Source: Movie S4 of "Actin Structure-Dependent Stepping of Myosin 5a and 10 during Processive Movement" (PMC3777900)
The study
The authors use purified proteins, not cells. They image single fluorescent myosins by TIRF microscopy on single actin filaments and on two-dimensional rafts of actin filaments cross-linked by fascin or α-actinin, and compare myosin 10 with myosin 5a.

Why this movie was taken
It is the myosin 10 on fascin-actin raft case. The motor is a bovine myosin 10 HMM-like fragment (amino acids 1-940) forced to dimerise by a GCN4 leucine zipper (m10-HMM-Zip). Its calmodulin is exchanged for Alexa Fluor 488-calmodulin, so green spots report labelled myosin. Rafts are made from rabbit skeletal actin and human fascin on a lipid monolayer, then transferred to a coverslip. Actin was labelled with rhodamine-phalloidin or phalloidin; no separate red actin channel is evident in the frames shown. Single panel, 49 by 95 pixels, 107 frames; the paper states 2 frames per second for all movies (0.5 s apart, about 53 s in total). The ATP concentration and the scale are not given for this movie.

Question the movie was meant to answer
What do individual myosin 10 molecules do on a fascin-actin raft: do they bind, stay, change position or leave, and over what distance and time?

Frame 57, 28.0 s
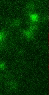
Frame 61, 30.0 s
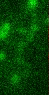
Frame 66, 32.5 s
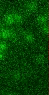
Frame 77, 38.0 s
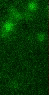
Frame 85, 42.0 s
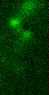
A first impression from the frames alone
A branch point: successive myosin 10 signals pass one place and leave by two different routes. Seen: myosin occupies nearly the same place right of centre at 27.0, 30.0 and 43.5 s. After 27.0 s, signal continues almost straight up to the upper-edge site by 30 s. After 30.0 and 43.5 s, signal veers right instead. Those two rightward passages nearly superimpose: positions at 31.5 and 45.0 s match, as do those at the right border at 33.0 and 46.5 s, so both cover that last stretch in the same 1.5 s. A motor at 24.5 s also sits on this branch. The notes describe these as separate runs, and the summary names only the left-side route as shared. Inference: filaments or bundles cross or diverge here, and a dimer can take either exit. This would also explain why the place is often occupied and why the long-lived neighbour slows there. The upward exit is the weaker case because exchange between sites remains possible.

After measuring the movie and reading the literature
The claimed fork is not shown
The one myosin 10 motor said to leave a junction upward actually walked on to the right while a second spot appeared above it, so this movie does not show motors choosing between two exits, although it cannot rule out a second path.

First, what went against me. I earlier said the upward path carries no directed signal. Tested at short lags it does, even without the disputed frames, and leakage from the right branch does not explain it. Such flow is common across this field (78th percentile of 143 arbitrary vertical segments), so it does not show an exit from the junction, but I no longer claim that there is only one track. The decisive test, an actin image of this crop, cannot be run: I could not register the raft panel of Figure S5B.

What stands is narrower. The event offered as an upward exit is not one. The motor at 27.0 s bends right and reaches the border by 33 s. It is linked through the bend at limits of 4.5 and 6 px, and the kymograph shows a continuous ridge. The positions at 27.0 and 30.0 s are this same motor 11 px apart, not two visits by successive motors.

The upward signal is a second spot. In frames 56-57 it lies at (33,17) while the motor is still at (27-29,32-34); two-spot fits win by 268-838 BIC in frames 55-58. The motor does not dim, so a split is unlikely. Its jumps would mean 700-850 nm/s at the inferred scale, against 165 ± 43 nm/s in the paper. Separate binding, or a fast mover on another filament, fits better. Where it came from is untested.

The count is small. At conservative limits, one motor goes from stem to right, one from the junction to right, and none goes up. Looser limits produce upward tracks, two from the stem, but also reroute the clear motor. Injected upward motors were recovered in 6 of 8 trials when bright, 1 of 8 when dim, so dim exits could be missed. Faint upper spots in frames 5-6 and 41-44 remain untraced.

The reader was right that the passage at 42-47 s retraces the right branch, within about 1 px on average. A fixed bent track explains that, but the bend's cause is unseen.

Figure S5B very probably plots this movie's stem runs and stops near the bend. Figures 3 and 5-7 concern side steps between filaments 12 nm apart, far below this scale. Route choice at actin crossings is already known for myosin Va cargo. I put 0.85 on the cited fork being two spots joined by eye, and 0.12 on a real choice of exits.

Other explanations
1) Real fork or crossing used by other motors. For: upward-directed signal in the upper half beyond right-branch leakage, and faint upper spots in frames 5-6 and 41-44. Against: no conservative track from stem to up, and upward flow is common across the field. 0.15, compatible with the best explanation of the cited event.
2) Upward spot is a fast or hopping motor on another filament, not using the stem. For: frames 55-57 drive the upward correlation and the top site brightens at frame 59 (5.45 against median 2.36). Against: one event, indistinguishable from separate bindings. 0.25, a version of the best explanation.
3) Identity swap, M1 going up and a newcomer going right. Against: in frames 56-57 both are resolved 15 px apart. A swap among faint spots in frames 58-61 would alter who went right, but not the coexistence. 0.07.
4) M1 split into two. Against: no dimming, and the newcomer is 8-12 px ahead in frames 54-55. 0.03.

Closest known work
Nearest: PMC5461480 (opened, passages): liposomes with about 10 myosin Va motors at actin intersections, 62% straight, 33% turn. Same: route choice at a crossing. Differs: motor, multi-motor cargo, verified crossing. PMC3777900 (opened, source): same runs plotted in Figure S5B, nanometre side steps, no fork. PMC5346999 (opened, passages): myosin X meanders on filopodia with y-steps near 24 nm. PMC4377546 (opened, passages): cites Ali 2007 and 2013 on single myosin V and VI at intersections; originals not opened. PMC5025751 (opened, passages): myosin X on bundles, not forks. Left as new: nothing demonstrated.

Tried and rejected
Long-lag correlation as proof of no upward flow: withdrawn after short-lag, leakage and specificity tests. The roll null is too lenient, since the off-track line passes it at short lags. Seeded nearest-neighbour tracks jumped between spots. Link limits of 9-12 px rerouted M1. Splitting: no dimming. Drift: at most 2.1 px. Registering Figure S5B's red panel: failed, so the decisive actin test cannot be run. First divergence detector (4 pairs each in S2 and S3) admitted edge and crowded sites; the stricter one leaves 0 and 1.

